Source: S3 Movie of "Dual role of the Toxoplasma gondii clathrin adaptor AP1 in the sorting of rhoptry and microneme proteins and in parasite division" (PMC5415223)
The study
The authors remove or over-express the μ1 subunit of AP1, a vesicle-transport complex, in this intracellular parasite, grown in human foreskin fibroblasts, and test what AP1 does in the formation of secretory organelles and in parasite replication.

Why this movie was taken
It is live imaging of parasites in which rapamycin activates DiCre recombinase, which excises the μ1 gene and switches on YFP. Green YFP therefore marks APμ1-knockout parasites. Red is transiently expressed MORN1-cherry, a protein of the basal complex that forms a contractile ring. Panels, judged from their colours: left, MORN1-cherry; middle, YFP; right, merge. Inverted microscope, 40X objective. One frame every 10 min; the caption gives 5 h in total, while the file has 29 frames (about 4.7 h at that interval). No clock is printed; the scale bar length is not stated.

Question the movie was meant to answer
Where is MORN1 in parasites lacking APμ1, and does its distribution change over time as they replicate?

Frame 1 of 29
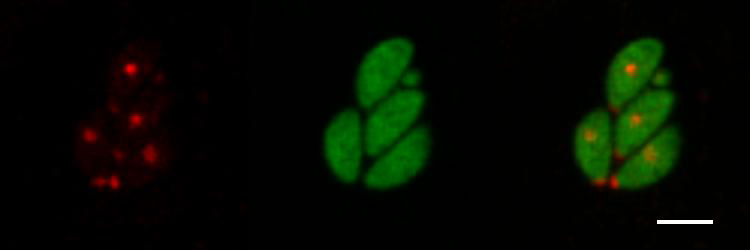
These are *Toxoplasma* tachyzoites, almost certainly sharing one parasitophorous vacuole inside an unlabelled fibroblast. Tachyzoites normally divide by endodyogeny: each mother builds two daughters internally, around the duplicating nucleus and Golgi, while making new micronemes and rhoptries. From other work, MORN1 sits at the centrocone, the spindle-organizing site on the nuclear envelope, and at the basal complex. It also forms a ring in each new bud, which travels with the growing daughter's rear edge and constricts to close it. AP1 sorts cargo in clathrin-coated vesicles at the trans-Golgi and endosome-like compartments. The experiment asks whether MORN1 still organizes, and daughters still separate, without its μ1 subunit.

All four full-sized parasites carry cytosolic YFP, so each has inherited the excised locus; how much μ1 protein remains cannot be read from YFP. Each holds one main internal MORN1 focus, probably the centrocone, and MORN1 also marks the posterior ends, strongly in two parasites and faintly in the other two. No paired daughter rings are resolved, so the parasites appear to be between rounds of budding or just entering one. A small YFP-positive body beside them could be a residual body or part of a parasite lying out of focus.

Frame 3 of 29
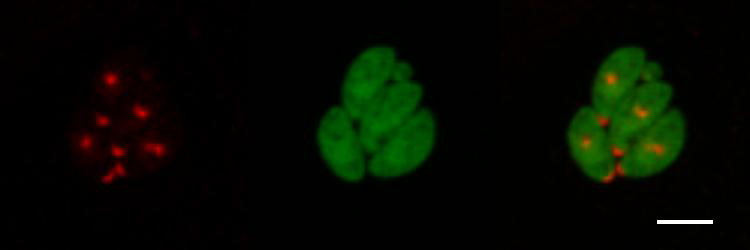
One of the four knockout parasites, the lower neighbour of the middle one, may be starting to divide. Its single internal MORN1 focus has stretched to nearly twice the length of the compact foci, with a hint of two parts. This is probably the centrocone duplicating or separating as the spindle forms, perhaps with MORN1 beginning to gather for new buds; the two cannot be told apart here. The same focus was already broad at the start and compact ten minutes later, so focus or tilt could contribute. The middle parasite's focus is only slightly elongated, too little to call duplication, and the other two parasites keep one compact focus.

MORN1 now marks all four posterior ends clearly, and these face a common centre, as in a normal rosette. The two formerly faint basal complexes probably came into focus as the parasites shifted, rather than recruiting new MORN1. Without μ1, MORN1 still reaches its mature basal site.

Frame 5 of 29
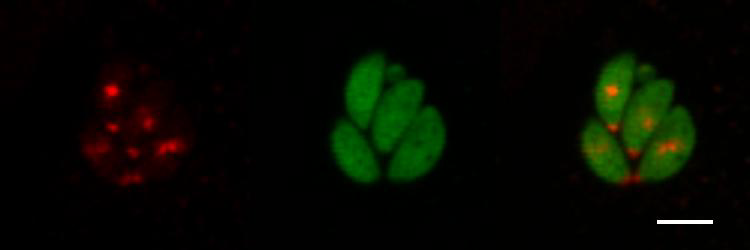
The lower-right knockout parasite is probably entering division: its internal MORN1 resolved into two separate foci ten minutes ago, and now forms a broader, lumpy band with at least two bright parts. Two foci fit a duplicated centrocone, with each half serving one future daughter. The band could mean MORN1 is also gathering for the buds; in other work MORN1 first appears as a hazy cloud around the duplicated centrosomes before it assembles into daughter rings [PMC9103881]. A change of tilt or focus would look similar.

The left parasite's focus stayed compact until ten minutes ago and has now spread into a dim patch about half as bright. Its basal MORN1 has dimmed as well, so defocus is the simpler explanation. The upper parasite keeps one compact focus, and the middle one has a compact focus with a faint second patch.

MORN1 remains at all four posterior ends, so the mothers' basal complexes persist while new MORN1 structures may be forming inside. So far, μ1 excision has not visibly blocked this early step.

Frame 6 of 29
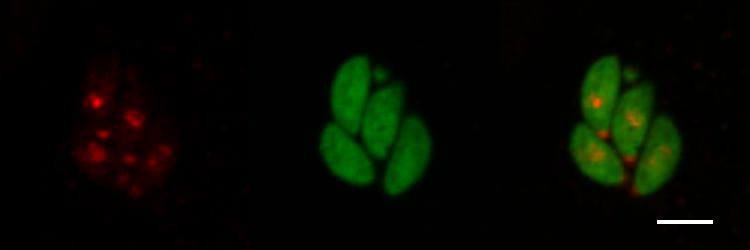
The left and lower-right knockout parasites have probably tilted or moved out of focus, so their MORN1 cannot be read as progress here. The lower-right parasite shows two internal patches with a gap between them, as a duplicated centrocone would, but they are only half as bright as its single band ten minutes ago. The basal MORN1 of both cells has dimmed by a similar amount, and the lower-right cell looks narrower. Two daughters forming around separate centrocones remains possible.

The middle parasite's focus has become a brighter, slanted band with two joined parts, which could be the same early step, although such elongations have reversed before. The left parasite's MORN1 remains broad, with a slightly stronger core, and the upper parasite still keeps one compact focus.

The left and lower-right parasites have separated slightly at their posterior ends, so the basal MORN1 that looked merged now appears as two weak spots, one per mother. All four mothers keep their basal MORN1.

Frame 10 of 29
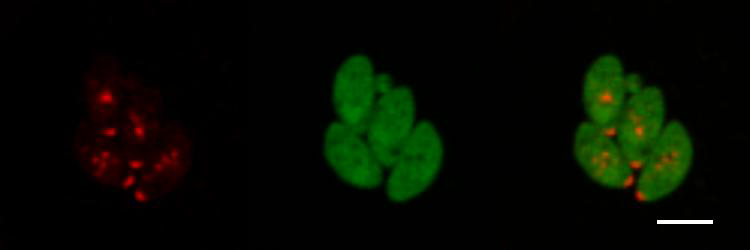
The left and lower-right knockout parasites have probably moved into daughter budding. Each one's internal MORN1 has changed from one or two patches into a cluster of small spots across the cell's middle, seen in both of the last two frames. A daughter ring cut by the focal plane would appear as two dots, so two rings plus two centrocones could give such a cluster, though no complete ring is resolved. The lower-right parasite had gone back to a single compact focus thirty minutes ago, so this cluster is firmer evidence of budding than its earlier doubling.

All four cells look somewhat broader than forty minutes ago, the lower-right one most, by about a quarter. Mothers filling with daughters would broaden, but tilt and focus could contribute.

The middle parasite showed two foci ten minutes ago and now has one bright focus with a fainter extension. The upper parasite's focus has twice looked stretched or double and then returned to single, so its duplication is unconfirmed.

All four mothers keep compact basal MORN1, sharper now, probably through better focus. Loss of μ1 has apparently not stopped MORN1 from assembling new internal structures.

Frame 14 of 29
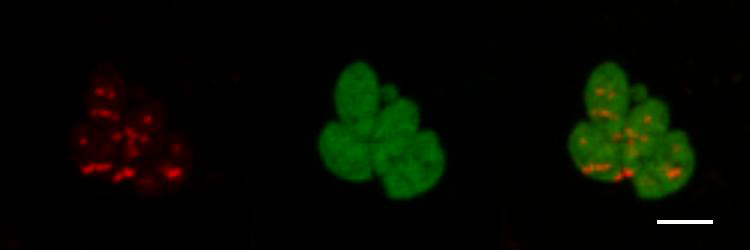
All four knockout parasites now appear to be in endodyogeny, so μ1 excision has not prevented bud formation. The upper parasite shows the expected layout best: its single focus gave way to two foci, probably duplicated centrocones, with a MORN1 band behind them. Over twenty minutes the gap between foci and band nearly doubled, to about a quarter of the mother's length. That fits the rings at the rear edges of two growing daughters, seen edge-on, moving toward the mother's posterior end.

The left parasite is slightly ahead: its spots sorted into two foci and two short bars, which brightened and nearly aligned along its flank.

The lower-right parasite's daughters are misaligned. While its posterior MORN1 was still visible, one centrocone-like focus lay close to that posterior end and the other toward the apical end, with the bud-ring MORN1 between them, gathering into one intense bar at the flank. One daughter therefore seems to point backward relative to its mother, unless a tilt in depth misleads. The middle parasite's scattered spots cannot be assigned to rings.

The lower-right mother's basal MORN1 persisted until ten minutes ago and is now missing, while the upper mother's has dimmed. The old basal complexes may be dismantling, but the cells have also tilted, so focus could explain this.

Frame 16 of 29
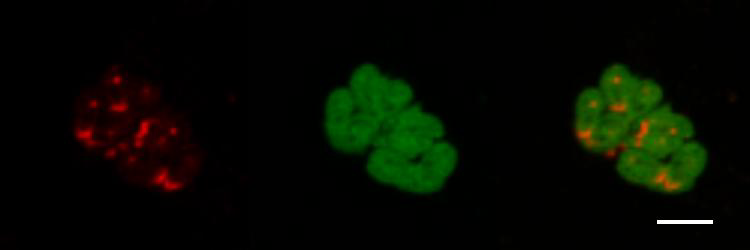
All four knockout parasites have entered late endodyogeny, and paired daughters are emerging from their mothers. The lower-right and left parasites split first: ten minutes ago each had a YFP-free notch opening on the side opposite its MORN1 bars, between what should be the daughters' apical ends. In the lower-right parasite this is the mother's flank rather than its apical tip, as expected if its daughters lie askew. The upper parasite then changed from a smooth oval with two foci to two lobes, each holding one, though the small body beside it could be confusing its second lobe. The middle parasite is only starting to indent, and its MORN1 has gathered into one long bar at its side.

The daughters still appear joined at their rear ends, where MORN1 forms short bars, as expected for daughter basal complexes; one focus per lobe fits a centrocone in each daughter. The bar in the lower-right parasite has resolved into two, one per daughter. The upper bar has become shorter and brighter, which fits ring constriction but equally two rings overlapping as the pair turns.

MORN1 outside the YFP, between the left and lower-right parasites, has dimmed and fragmented, perhaps maternal basal complex being discarded. Loss of μ1 has not prevented daughter emergence; final separation remains untested.

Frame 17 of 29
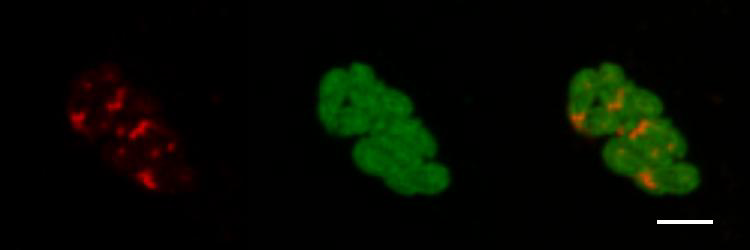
The knockout daughters are spreading apart at their apical ends while staying joined at the rear. This is clearest in the lower-right pair, where one daughter has swung outward until the two lie almost end to end, with MORN1 concentrated at the hinge between them. These two seemed to bud in nearly opposite directions, so lying end to end may continue that arrangement. The left pair also remains open around a YFP-free gap, its MORN1 still at the shared rear.

In the upper pair, the single MORN1 bar has resolved into two bars meeting at an angle, one facing each lobe, as expected for two daughter basal complexes at a common base. Its brief shortening therefore looks like overlap of the two rings rather than constriction.

The middle parasite still lags: it shows two clear foci, probably one centrocone per daughter, and a two-part posterior bar, but no deep cleft. MORN1 outside the YFP has shrunk mostly to one spot, which fits maternal remnants being lost, or leaving focus. Without μ1, MORN1 still reaches the daughters' rear ends; whether they fully separate is not yet shown.

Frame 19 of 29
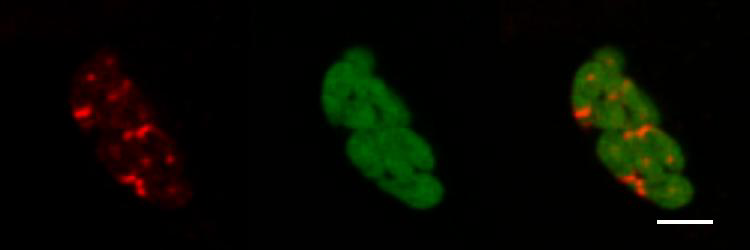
The knockout daughters keep their MORN1 at the joined rear ends, and none has clearly separated. All MORN1 signals, including the centrocone-like foci and the cytosolic haze, brightened together in this frame, so the stronger bars do not show new recruitment to the basal complexes. In the lower-right pair, the MORN1 at the hinge reads as two bars meeting at an angle, probably one basal ring per daughter seen edge-on.

The upper pair's two bars first lined up as the daughters swung apart, then became two dimmer, separated spots even though the other assemblies brightened. This could mean the rear ends are parting, but YFP has also blurred there, so defocus may explain it. The left pair's MORN1 remains a compact bar at the shared rear, about the same length as twenty minutes ago.

The middle parasite keeps two centrocone-like foci and no deep cleft. Its posterior MORN1 now shows a gap between two pieces, one of which could be a second daughter ring. Without μ1, basal MORN1 persists, while final separation remains unproven.

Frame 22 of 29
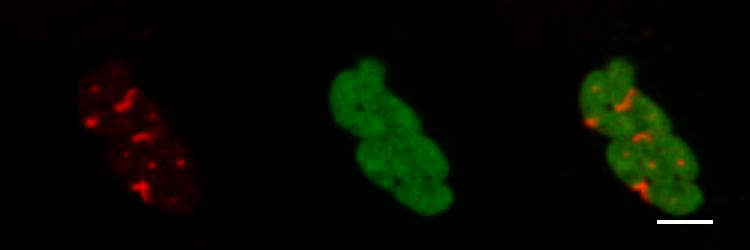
The knockout daughters show no further visible progress: for about an hour since they emerged, each pair has stayed together at the rear, with MORN1 held at the shared base. The upper pair's two dim spots became one continuous, bent MORN1 bar within ten minutes and stayed that way, so its rear ends had not parted. This bar probably comprises two adjoining basal complexes, yet it is about two and a half times as long as a mother's compact basal spot, more than two such spots side by side. Its rings may therefore not be fully compacted, although their orientation is unknown.

The left pair's basal MORN1 has shrunk from a bar to a rounder spot, and the middle pair's from a segmented line to a short arc. Ring constriction could do this, but so could rotation. The lower-right pair keeps its angled double bar.

Compact, centrocone-like foci persist in several daughters, with no sign of new buds. In other work, normal sister parasites also stay connected posteriorly and share cytoplasm [PMC5477499], so attachment alone does not show a μ1 defect.

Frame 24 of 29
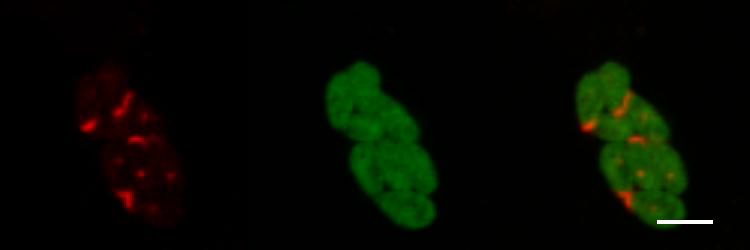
The knockout daughters remain in the same paused-looking state: over these 20 minutes no pair visibly separates, and none shows duplicated foci or new bud rings. The left pair's basal MORN1, which I described as shrinking to a rounder spot, is a short bar again, and the middle pair's arc broadened and dimmed before returning to a crisp arc. Constriction should not reverse this way, so those size changes were probably rotation or focus rather than ring closure.

The upper pair's bent bar and the lower-right pair's angled double bar both persist, so MORN1 is stably held at the daughters' shared rear ends without μ1. Single centrocone-like foci also remain in several daughters, fitting parasites between division rounds; the one fading in the upper-left daughter has probably left focus. YFP-free gaps still outline neighbouring daughters, but YFP cannot show whether a narrow cytoplasmic bridge joins them at the base.

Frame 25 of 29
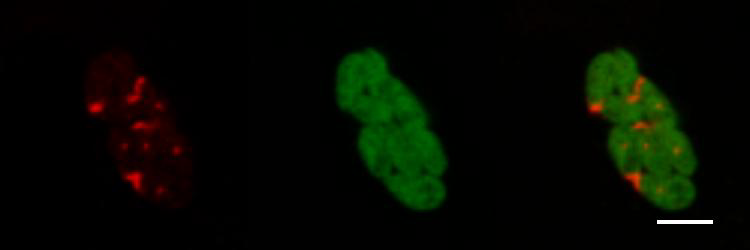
The knockout daughters still look paused between division rounds: over these ten minutes none shows a new bud ring or duplicated focus, and no pair comes apart. Their centrocone-like MORN1 foci are now easier to see, with three in the lower central group, one in the lowest daughter and one in the right-hand daughter of the upper pair. Because several sharpened together, better focus is more likely than new MORN1 recruitment. Two of these foci also lie closer to the middle pair's basal arc, probably because those daughters rolled or tilted. The two foci now side by side seem to belong to neighbouring daughters, so I would not read them as a duplicated centrocone.

All four basal MORN1 assemblies persist: the left pair's short bar, the upper pair's bent bar, the middle pair's arc and the lower-right pair's angled double bar. Without μ1, MORN1 therefore remains stably placed at the daughters' rear ends, but its presence there cannot show whether the final connection has been cut.

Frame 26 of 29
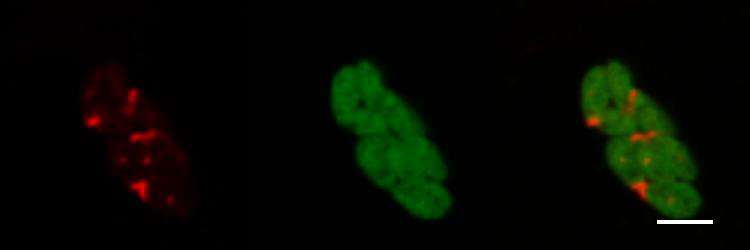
The knockout daughters remain in the same paused-looking state, with no new bud rings and no pair separating. The clearest change is in the middle pair, whose basal MORN1 arc now reads as two short segments meeting end to end. This is probably one basal complex per daughter at a shared base, much like the segmented line seen earlier. Its return argues further against progressive ring constriction, and rolling or refocusing explains it more simply than new assembly.

Foci have faded in the two right-hand daughters, where the YFP edge has also softened, while a faint one has reappeared in the upper-left daughter. The vacuole has therefore probably tilted rather than lost centrocone MORN1. The two side-by-side foci keep nearly the same spacing, fitting separate daughters. One limb of the upper pair's bent bar has dimmed, but it has recovered from similar dimming before, so I would not call this disassembly.

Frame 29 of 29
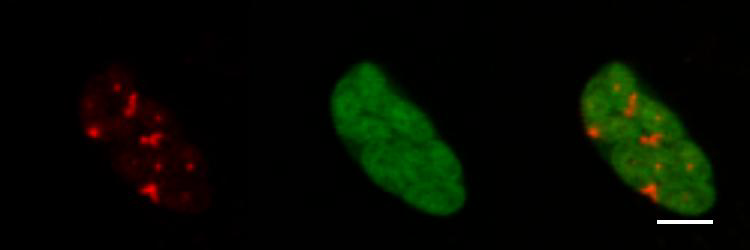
The knockout daughters end the movie packed together, with no pair visibly separated and no new buds. Over these 30 minutes most of the notches in the YFP outline disappear and it becomes nearly a smooth oval, so the daughters probably settled closer together or rolled. The YFP edge has also softened, which could hide narrow gaps, so this does not show that they fused.

Centrocone-like foci return in both right-hand daughters and in the uppermost daughter, while those in the lowest and left-central daughters fade. This exchange supports tilt rather than loss or recruitment of MORN1. The upper pair's dimmed limb has also recovered. The middle pair's two segments became a short piece beside a forked one, probably adjoining rings turned in the vacuole.

Without μ1, MORN1 followed one budding round and stayed at the daughters' rear ends. About two hours after emergence, the absence of new buds fits the usual cycle of roughly 6–8 hours and is no sign of arrest; whether the last connection was cut remains unresolved.

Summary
*Toxoplasma* tachyzoites divide by endodyogeny: two daughters form inside the mother around duplicated centrocones, and MORN1 rings follow their growing rear edges. Here four YFP-positive knockout parasites, probably in one vacuole, start with mostly single centrocone-like MORN1 foci and basal MORN1 at their rear ends (0 min). Between about 20 and 90 min, the foci broaden, double or scatter, slightly out of step and with reversals that suggest focus changes. From about 100 to 130 min, paired foci with bars behind them fit growing buds seen edge-on; in the upper parasite the bars move away from the foci toward the posterior end, while in the lower-right one the two daughters seem to point in nearly opposite directions. Some maternal basal MORN1 dims or disappears from view. At about 140–150 min three mothers split into lobes, with the middle one lagging. Around 160 min, two-part MORN1 bars lie where sister daughters meet. From then to 280 min, four basal MORN1 assemblies persist, their shapes varying with rotation or focus. Sisters stay together, no new buds appear, and the group ends tightly packed in a nearly smooth outline.

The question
Partly answered. In knockout parasites MORN1 occupies centrocone-like foci and the posterior ends (frames 1 and 6). Its distribution does change with division: internal structures multiply and resemble bud rings (frames 10–14), then MORN1 concentrates where sister daughters meet at the rear (frames 16–17) and stays there to the end (frames 24 and 29). Excision therefore did not block MORN1 recruitment, budding or relocation in this round. Whether the rings constricted normally is open: the left pair's assembly shrank to nearly the size of a mother's compact basal spot, but the upper pair's bar stayed about two and a half times that long in most frames from 170 to 240 min. No complete ring or membrane is resolved, so full separation cannot be judged. One vacuole, no control here, transient MORN1 expression and possible leftover μ1 also limit the conclusion.

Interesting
1. Sister daughters remain paired at MORN1-rich bases for about two hours after emergence, and one pair's bar stays long. Loss of μ1 might impair ring compaction or final separation. In the paper's egress movie, a group of YFP-positive parasites also stays tethered until the end of the nearly ten-minute recording while YFP-negative parasites disperse. Normal sisters also stay connected inside the vacuole [PMC5477499], so confidence is low to moderate. Photobleaching YFP in one sister would test for a shared cytoplasm; a plasma-membrane or IMC marker, electron microscopy and time-matched controls would test for a scission defect.

2. The mothers' rear ends initially face a common centre, yet the four daughter pairs end with basal MORN1 at separate sites. This may begin during budding: in the lower-right mother one centrocone lay nearer the mother's posterior end than its bud ring did (frames 11–13), as if that daughter grew backward. In other work about 95% of control daughters grew in the same orientation, against 43% without the actin regulator CAP, which also disrupts rosettes [PMC6785269]. One mother could be chance, and a single plane can mislead, so confidence is low to moderate. Three-dimensional imaging with an IMC marker and an actin chromobody, beside controls, would test this.

3. Basal MORN1 outside the YFP fragments and fades as daughters emerge, possibly through disposal of maternal complexes. Confidence is moderate at best because focus shifts. Photoconvertible MORN1 would distinguish loss of old protein from its reuse in daughters.

